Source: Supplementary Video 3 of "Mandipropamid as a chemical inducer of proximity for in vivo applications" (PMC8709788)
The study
The authors test whether the agrochemical mandipropamid (Mandi) can act as a chemical inducer of proximity, a small molecule meant to bring two engineered protein domains together, in cultured cells and in living animals. The two domains are PYRMandi, a sixfold mutant of a plant hormone receptor, and its partner ABI.

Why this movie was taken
It is the test in a living animal. Zebrafish embryos were injected at the one- to two-cell stage with plasmids for both proteins, giving mosaic expression, and were filmed by confocal microscopy at 3-5 days, embedded in agarose, at room temperature. The cell type is not stated for this movie. Left panel: eGFP-ABI, made as a cytosolic protein (green in merge). Middle: LYN-mCherry-PYRMandi, targeted to the plasma membrane (magenta in merge). Right: merge. Mandi (500 nM final) was added on top of the embryo at time 0; the printed clock runs from -09:39 to 19:17 min. Images were corrected for photobleaching and smoothed with a two-frame running average. Scale bar 40 µm.

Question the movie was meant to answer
Does the distribution of either protein change after Mandi is added, and if so where, how soon and in which cells?

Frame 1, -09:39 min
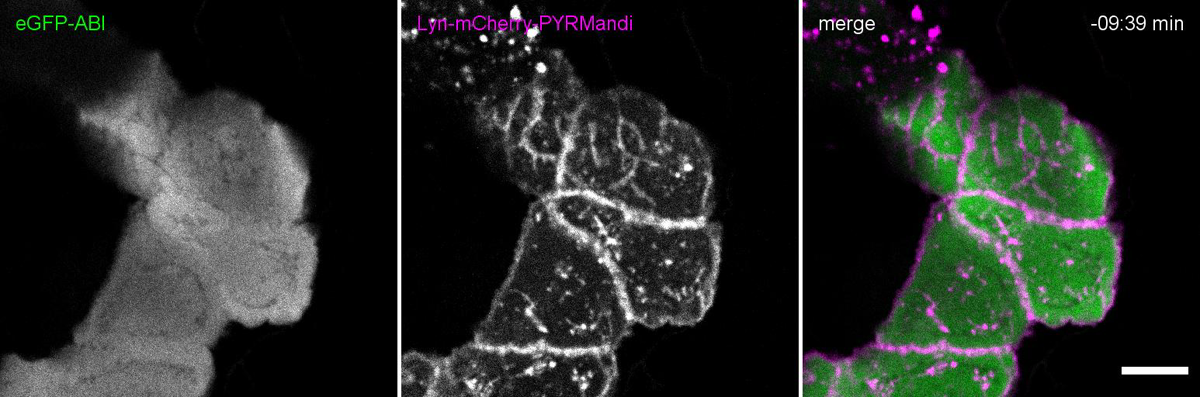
The cells are a mosaic patch in a living zebrafish larva that took up both plasmids, so each carries the two halves of a chemically controlled switch. Their broad, flat, tightly joined shapes suggest surface epithelium, probably skin, with non-expressing tissue appearing dark around them. In plants, hormone-bound PYR receptors grip ABI phosphatases. PYRMandi is re-engineered to accept mandipropamid instead, and here a Lyn lipid anchor holds it on the inner face of the plasma membrane. The test is whether Mandi can cross living tissue, enter these cells and make the anchored receptor capture ABI from the cytosol.

Nearly ten minutes before addition, the switch looks open. eGFP-ABI fills the cell bodies diffusely, at somewhat different levels from cell to cell, with no enrichment along the borders. Lyn-mCherry-PYRMandi outlines the cells, most strongly where two expressing cells meet and both contribute a membrane, and more weakly at edges facing unlabelled neighbours. It also marks internal puncta, probably endosomes or Golgi-derived carriers, and branching lines in the upper cells that may be membrane folds or contacts with cells beneath. ABI does not visibly concentrate on these either, so basal binding appears low and any later recruitment should stand out.

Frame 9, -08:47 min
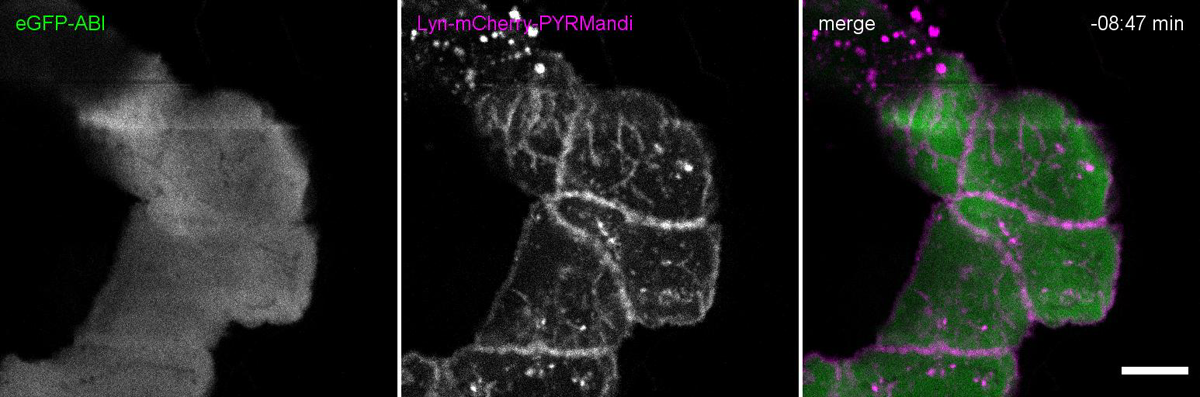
The switch stays open through this drug-free interval. eGFP-ABI remains diffuse in every expressing cell and does not build up along the borders or on the internal puncta, while Lyn-mCherry-PYRMandi stays anchored at the membrane. A few puncta shift or change shape within tens of seconds, as moving endosomes or carriers would, although small changes in depth could contribute.

The abrupt change at the end is probably the living animal moving or the focus slipping: both proteins change together, and banding crosses several cells at once. In the lower cells, the rounded outlines in the ABI signal, probably nuclear boundaries, fade as fine PYRMandi-positive lines appear. These lines resemble the network in the upper cells, so that network probably lies at a particular depth, as surface folds or basal contacts would, and is not special to those cells. Real recruitment should instead move ABI onto membranes without a matching rearrangement of PYRMandi.

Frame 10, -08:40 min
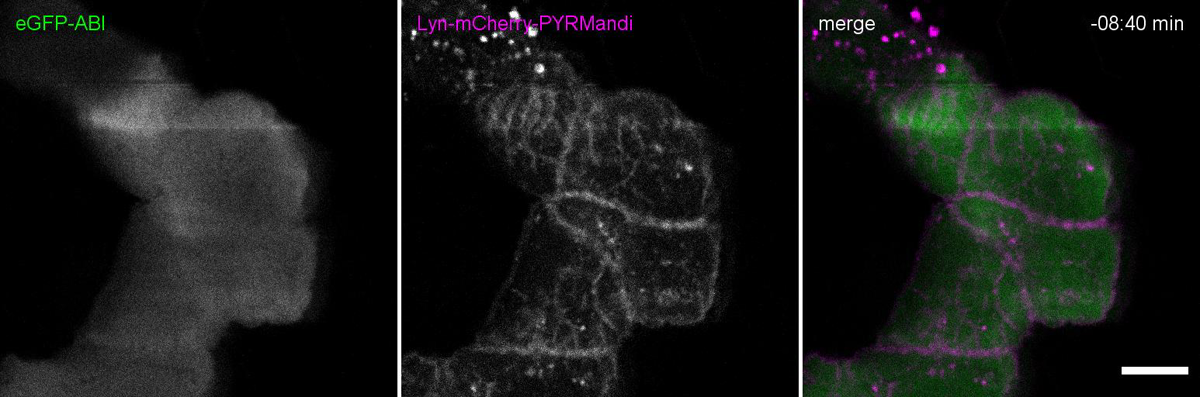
The switch stays open, and what changes over these seven seconds is probably the level at which the tissue is being viewed. Both proteins dim together across most of the patch, too fast and too uniformly for protein loss. eGFP-ABI still fills the cytoplasm, with no gain along borders or on puncta.

The PYRMandi-positive lines become more extensive in the large lower cell and more closely packed in the uppermost one, while the slanting border between the two lower neighbours weakens and breaks up. The main puncta keep their places, so the cells have hardly moved sideways. New membrane could hardly be built across several cells this quickly, so a small shift in depth, blended by the two-frame averaging, fits better. This strengthens the earlier idea that the lines are folds or contacts on one face of these flat cells, though it cannot say which face. Later ABI recruitment must be judged against such drug-independent shifts.

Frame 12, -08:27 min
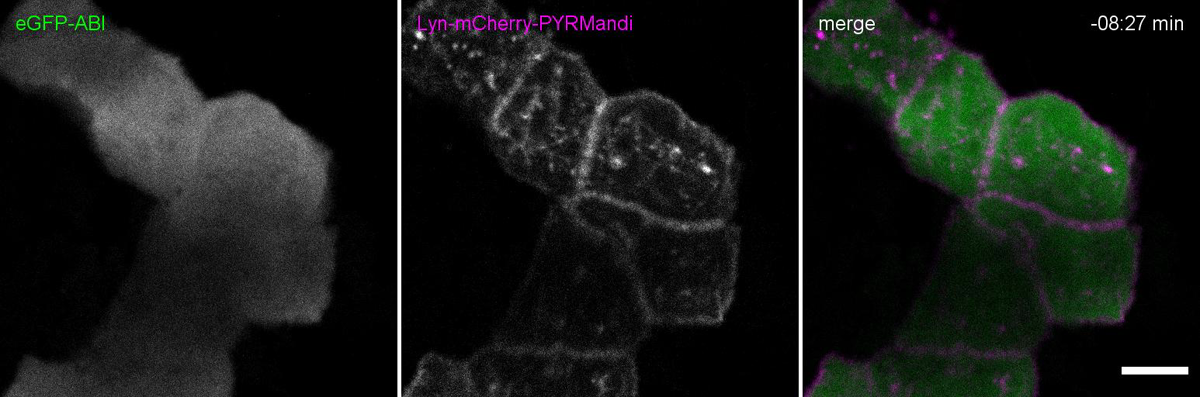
The animal probably moved and is now settling, so the imaging plane cuts the sheet at a new level while the switch stays open. The whole patch, lower cells as well as upper, jumps together by about 10 µm toward its outer free edge, nearly all of it within about seven seconds. That is a shift of the tissue, because crawling cells could not move so far so fast. The scan-line bands across the ABI signal also disappear.

The PYRMandi-positive network vanishes from the large lower cell and mostly gives way to a complete outline and scattered puncta in the uppermost one. The slanting border between the lower neighbours becomes more continuous again. Such rapid, coordinated loss strengthens the view that the lines lie on one face of these cells, outside the plane through their side walls. eGFP-ABI brightens in the upper cells, most in the cell beyond the uppermost one, while both proteins dim in the large lower cell, probably because the sheet is tilted. ABI remains diffuse even where PYRMandi-rich borders are sharp, so this brightening is not recruitment.

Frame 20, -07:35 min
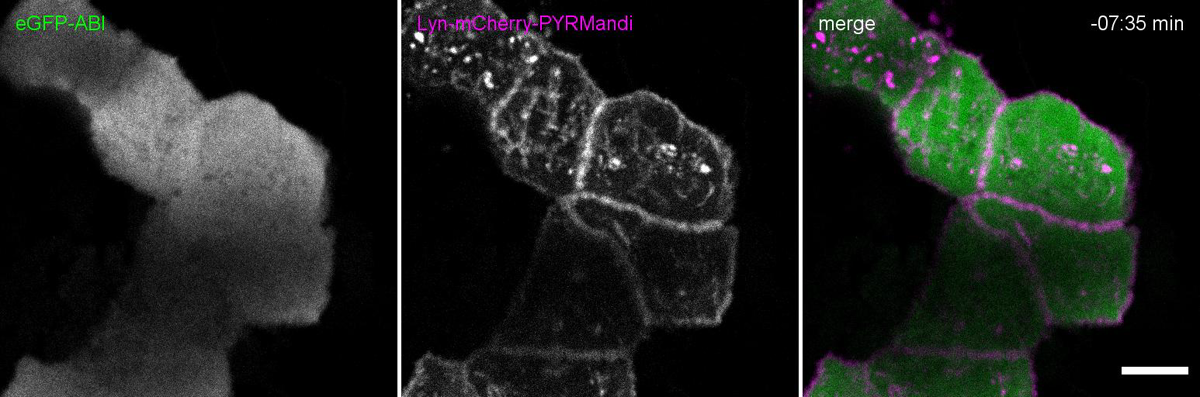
The switch remains open as the tissue settles. The cells now hold their positions, while deeper or better-focused parts of the upper cells probably come into view over the first 20 seconds or so. PYRMandi-positive puncta become brighter and more numerous, and small dark spots appear in the diffuse eGFP-ABI. These spots are probably organelles whose interiors exclude cytosolic protein, and they fit ABI remaining soluble rather than coating the compartments. Pale puncta and borders in the merge therefore reflect PYRMandi overlying ABI-filled cytoplasm, not capture.

In the right-hand upper cell, a few puncta give way to a loose, ring-like cluster that keeps rearranging, while the larger bodies on either side of it stay put. Moving or contacting endosomes could do this, though continuing depth drift may contribute, since both proteins in the lower cells also dim and then partly recover. Some anchored PYRMandi thus probably sits on internal membranes, which could become additional sites for ABI recruitment once Mandi arrives.

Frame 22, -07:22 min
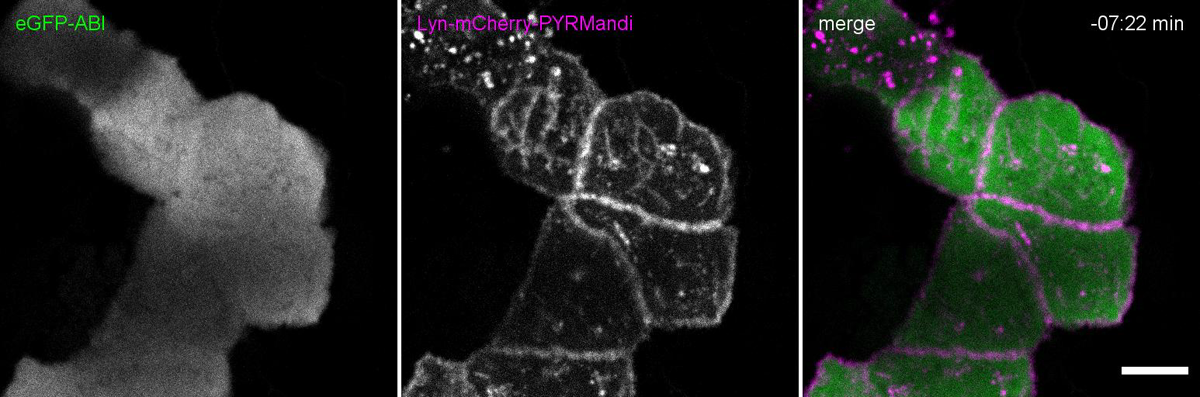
The switch stays open while the sheet shifts slightly in depth again, mostly in the last seven seconds. Both proteins brighten in the two lower cells, whose borders and small PYRMandi-positive puncta become clearer. eGFP-ABI meanwhile fades in the cell beyond the uppermost one and slightly in the uppermost cell. Within the right-hand upper cell it fades on the far side and rises on the side next to the lower cells, leaving the cell's total almost unchanged. Such a gradient inside a single cell fits a tilted sheet sliding through the focal plane, not a change in protein amount.

Fine PYRMandi lines return in the right-hand upper cell, and one punctum near its left junction fades, yet the borders hardly move. The ring-like cluster and its brightest neighbour persist, so they are probably stable compartments extending through some depth. A short PYRMandi-rich rod beside the slanting border also sharpens, perhaps a membrane fold cut edge-on. ABI does not concentrate on it or on any border, so anchored PYRMandi still shows no detectable capture without Mandi.

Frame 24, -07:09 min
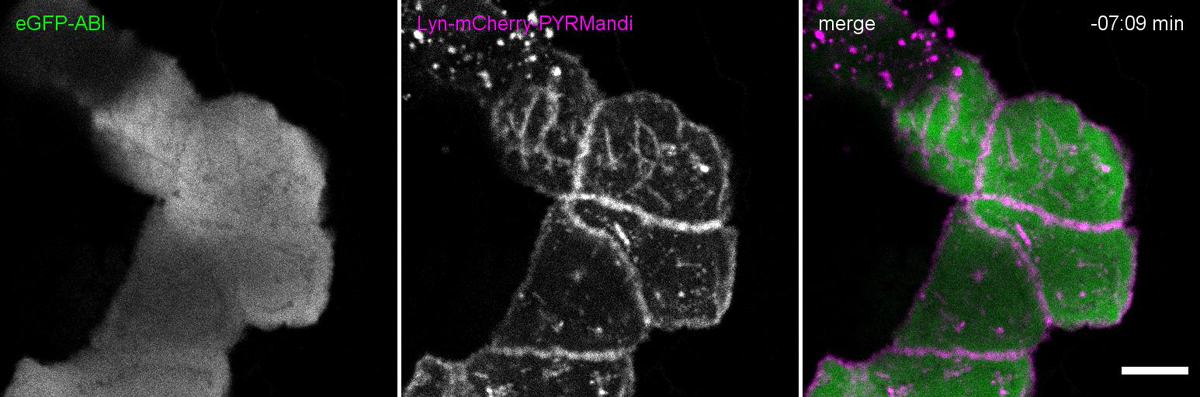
The switch is still open, and the depth shift of the last interval continues in the same direction. In the right-hand upper cell, the fine PYRMandi-positive lines sharpen over these 13 seconds while the ring-like cluster fades steadily and its brightest neighbour shrinks somewhat. The borders and the rod beside the slanting border hold their places, so the cells themselves are not moving sideways.

Lines gaining as vesicle-like bodies fade suggests that the focal plane is leaving the endosome-rich interior and nearing the face that bears the folds or contacts. Endosome movement could contribute to the fading. The cluster therefore probably spans less depth than I suggested in the last note.

eGFP-ABI stays diffuse but brightens by more than a third in the two lower cells, while it dims by about a tenth in the uppermost cell and by nearly half in the cell beyond it. The right-hand upper cell, which lies between them, hardly changes overall. This ordered gradient across the patch is what a tilted sheet should give. ABI gains nothing along the sharpened lines, rod or borders, so bringing more PYRMandi-bearing membrane into view does not by itself mimic recruitment.

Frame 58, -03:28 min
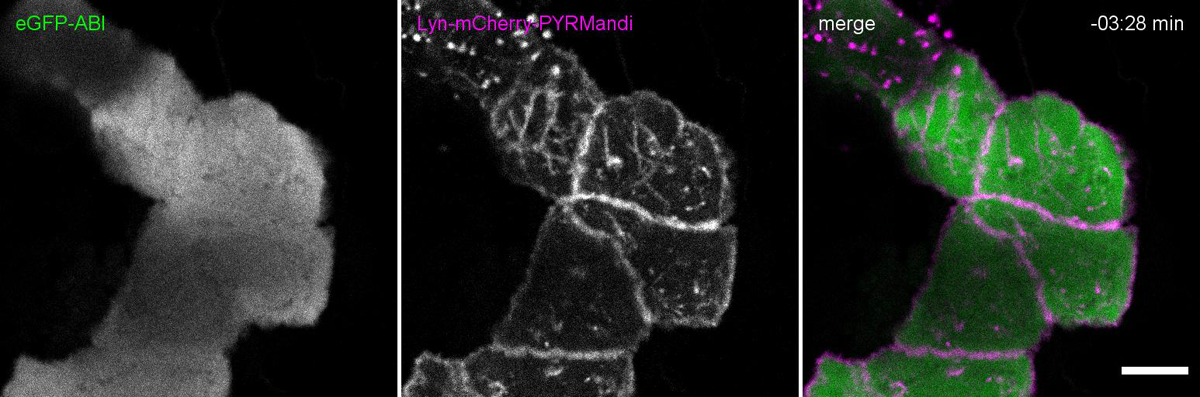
The switch stays open for nearly four more minutes without drug, while PYRMandi-bearing membranes inside the cells slowly change. In the right-hand upper cell, a bright PYRMandi-positive body builds up at the lower end of a long line by about -05:19, then persists. The borders and most of the network hold their places, so this looks more local than the earlier tissue-wide shifts. Probably a carrier has docked there or a fold has bunched up, although a body drifting into focus could look similar.

The rod beside the slanting border shrinks and fades to a faint remnant, and part of that border weakens too, so a slight change in depth probably contributes. The network's persistence over minutes fits lasting folds or contacts better than travelling endosomes.

eGFP-ABI remains diffuse and does not concentrate on the new body, the lines or the borders. Even newly prominent PYRMandi-rich membrane therefore captures no detectable ABI, extending the drug-free baseline.

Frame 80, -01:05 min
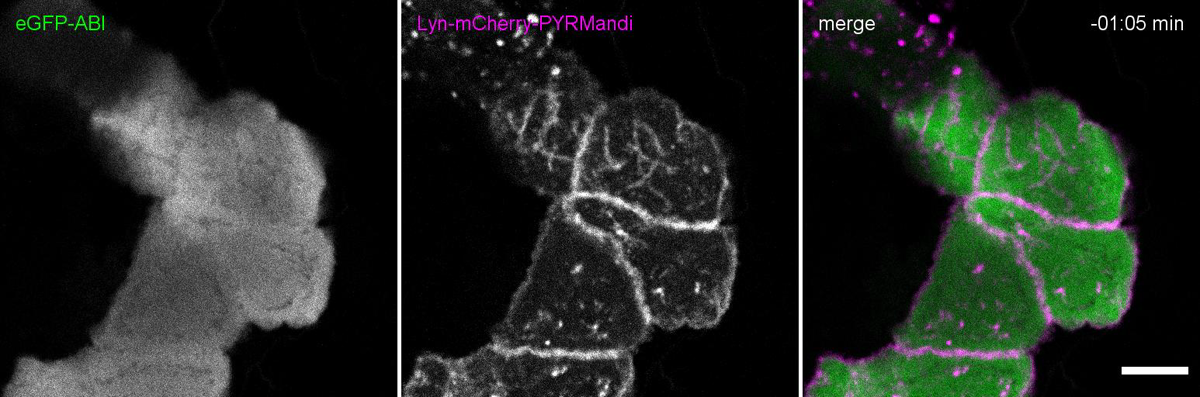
The switch stays open into the last minute or so before Mandi. Anchored PYRMandi keeps nearly the same arrangement for about two minutes, then the tissue shifts in depth again, mostly after -01:31. Both proteins brighten in the lower cells, where the slanting border becomes more continuous and PYRMandi-positive puncta sharpen. In the right-hand upper cell, peripheral puncta fade while the branching lines stand out more clearly. The cell borders barely move, so this again fits a tilted sheet sliding through the focal plane.

The body at the end of the long line shrinks and nearly disappears, mostly along with these other changes, and the rod beside the slanting border returns. Depth therefore probably explains more of their earlier appearance and fading than I suggested, though local membrane traffic remains possible.

eGFP-ABI brightens throughout the lower cytoplasm, with no matching rim at the sharpened borders or on puncta. This is the last baseline to compare with the drug response.

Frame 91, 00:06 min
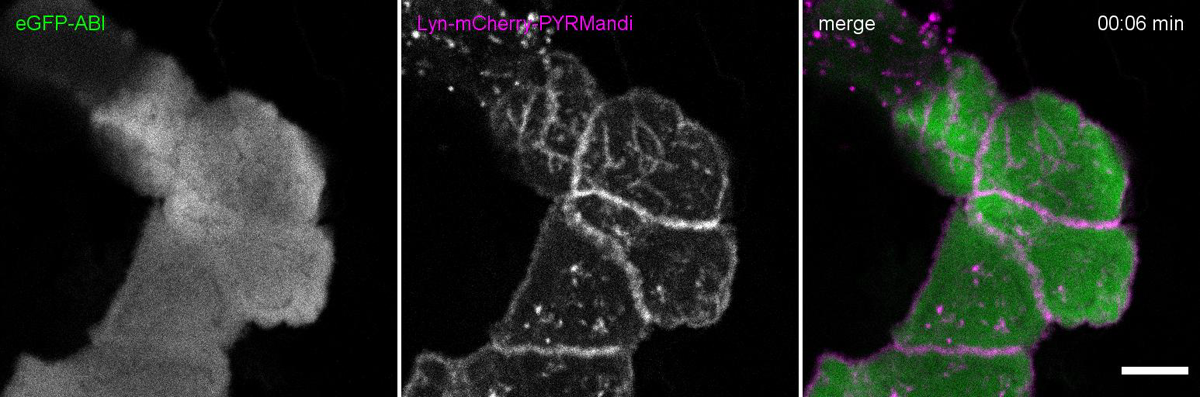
The switch is still open six seconds after Mandi was added. eGFP-ABI fills the cytoplasm with no rim along any border and no gain on puncta. This says little about the drug's potency, because Mandi must first mix into the medium, probably cross agarose and tissue, and enter the cells, and the two-frame average also still includes some pre-drug signal.

PYRMandi-bearing compartments keep rearranging in the lower-left cell. Near its lower right corner, a punctum opens into a small, shifting cluster within about 25 seconds, as clustering or tubulating endosomes might. This begins before Mandi, so it is not a drug response.

Almost all the other change comes in the last seven seconds, just as the drug goes on. eGFP-ABI drops by about a quarter in the cell below the lowest horizontal border and rises by a quarter in the lower-left cell. The slanting border becomes broader and fainter, the remains of the neighbouring rod fade further, and the rounded boundary in the lower-right cell's ABI signal becomes less distinct. The tissue is probably moving in depth again, perhaps nudged by the added liquid. The border's paler look in the merge is therefore weaker PYRMandi over cytosolic ABI, not capture.

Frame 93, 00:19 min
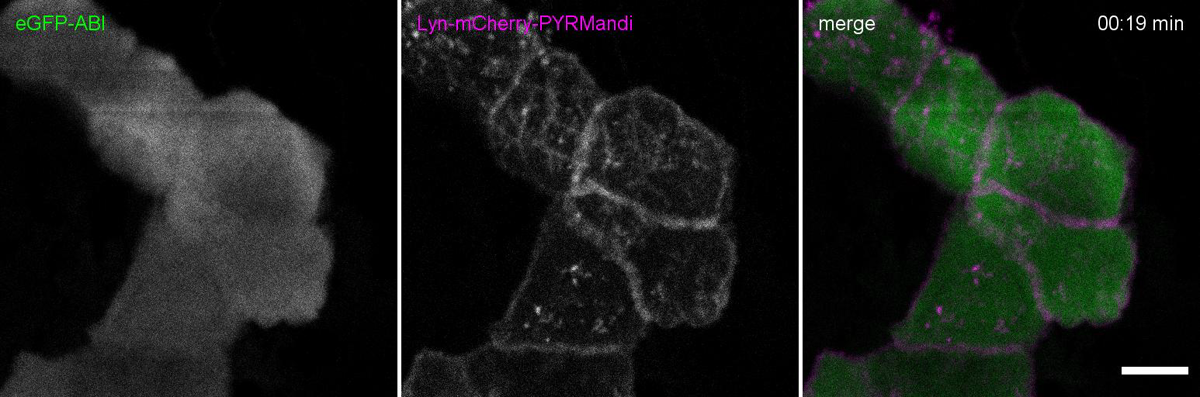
The switch still shows no sign of closing at 19 seconds, because eGFP-ABI remains diffuse and forms no rim on any PYRMandi-rich border or punctum. The tissue movement that began just after addition continues through both seven-second steps, and faint bands across the ABI signal return as they did with the earlier movement. Its timing suggests that adding liquid on top of the embryo nudged it, though a spontaneous movement is possible.

The cell beyond the uppermost one gains ABI throughout its cytoplasm, and a PYRMandi border between the two emerges. Everywhere else ABI dims, by about a quarter in the two upper cells and by more than a third in the lower ones, and PYRMandi dims too. In the right-hand upper cell, the branching lines break up into fainter spots. This resembles the earlier tissue movement, so the plane has probably left the line-bearing face of the upper cells and is entering their interior. The ABI brightening beyond the uppermost cell and the dimming elsewhere therefore reflect tissue position rather than a drug response.

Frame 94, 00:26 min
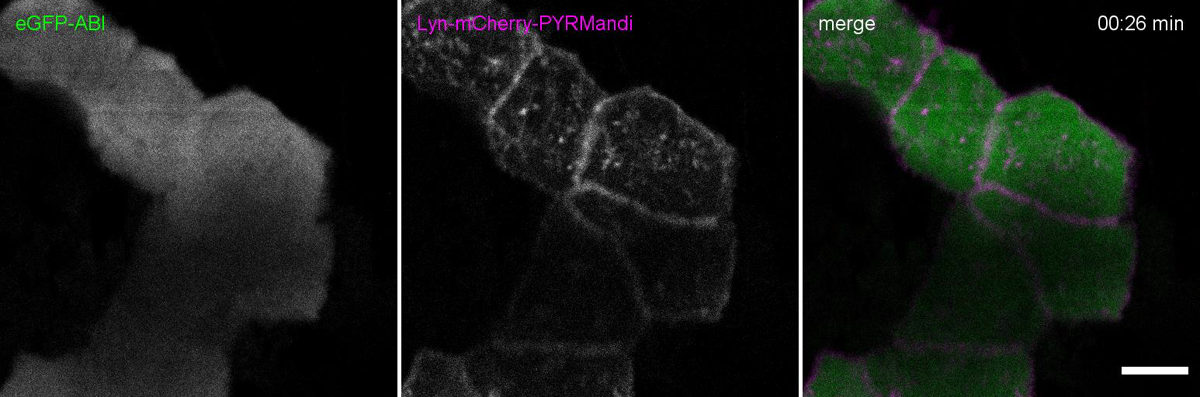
The switch still shows no sign of closing at 26 seconds, and the tissue's depth shift continues, now more strongly. Both proteins fade together across the two lower cells, where ABI signal falls by more than half, and the lower-left cell's PYRMandi-positive puncta disappear. eGFP-ABI is therefore not leaving the cytosol for membrane: the dimmed borders gain no ABI, and seven seconds is too short for both proteins to be degraded.

In the upper cells, the remaining lines give way to scattered puncta and sharper borders, so the plane now probably cuts their interior. ABI rises strongly in the cell beyond the uppermost one and on the far side of the right-hand upper cell, but not on that cell's side next to the lower pair. The lower cells lose puncta without gaining lines, as if the plane is leaving them through the face opposite the line-bearing one. The upper part of the slanting border changes from a broad haze to a thin line, consistent with a sloping side wall cut at a new level.

Cells beyond the lower pair had already dimmed and now hold level or recover slightly while the lower pair drops, so the sheet is probably curved rather than simply tilted, as I suggested earlier.

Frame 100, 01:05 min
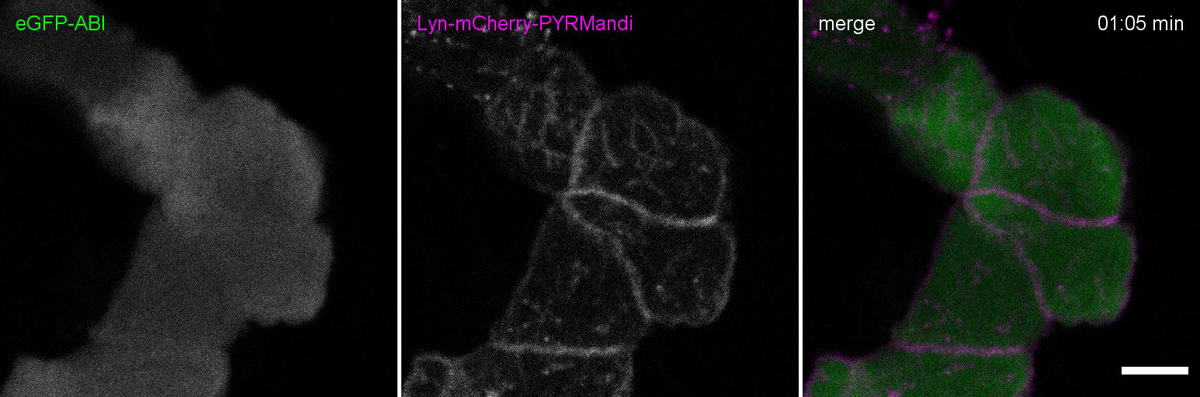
The switch still shows no sign of closing at 65 seconds, and the tissue has drifted back in depth. From about 00:39, the uppermost cell exchanges its puncta for PYRMandi-positive lines, and the right-hand upper cell follows some ten seconds later. The lower cells then brighten in both proteins and regain sharper borders and puncta. This ordered reversal fits a sloping or curved sheet whose line-bearing face meets the focal plane in one cell after another.

The long line in the right-hand upper cell returns with a PYRMandi-positive body at its lower end, which fades as the line sharpens. This makes depth a still likelier explanation for the similar body before Mandi than docking of a carrier. The line's return also supports a lasting fold or contact.

eGFP-ABI dims in the upper cells, most in the cell beyond the uppermost one, whose shared PYRMandi border also nearly disappears. No rim of ABI forms on the sharpened borders, so this loss is not recruitment. Drug delivery may still be limiting.

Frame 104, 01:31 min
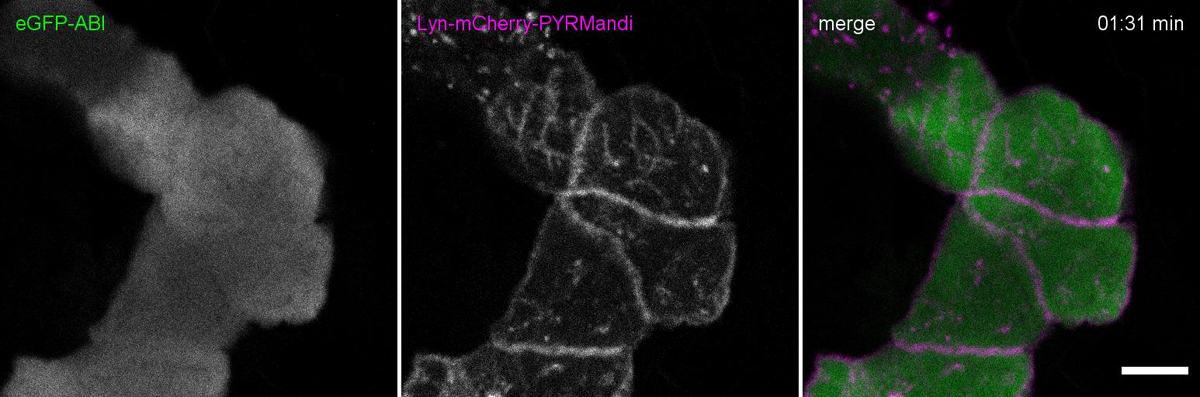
The switch still shows no sign of closing at 91 seconds. Both proteins brighten together by 40-55% in all four main cells and in the cell below them, while the borders stay put and the line network keeps its pattern. This is more even than the earlier tilt-like shifts, in which some cells gained as others lost. The whole patch is therefore probably coming back into focus, or its view is clearing after the liquid was added. ABI rises throughout the cytoplasm without forming a rim or drawing down the cytosol, as recruitment should.

In the right-hand upper cell, the PYRMandi-positive body at the lower end of the long line brightens again by 01:18 while the line remains. Its repeated return to one spot suggests a lasting structure attached to or just beside the line. A punctum near that cell's outer edge also strengthens steadily. In the lower-right cell, one punctum spreads into a faint patch as another nearby sharpens, so endosome movement may add to the general brightening. ABI gathers on none of these, and Mandi may not yet have reached an effective level inside the cells.

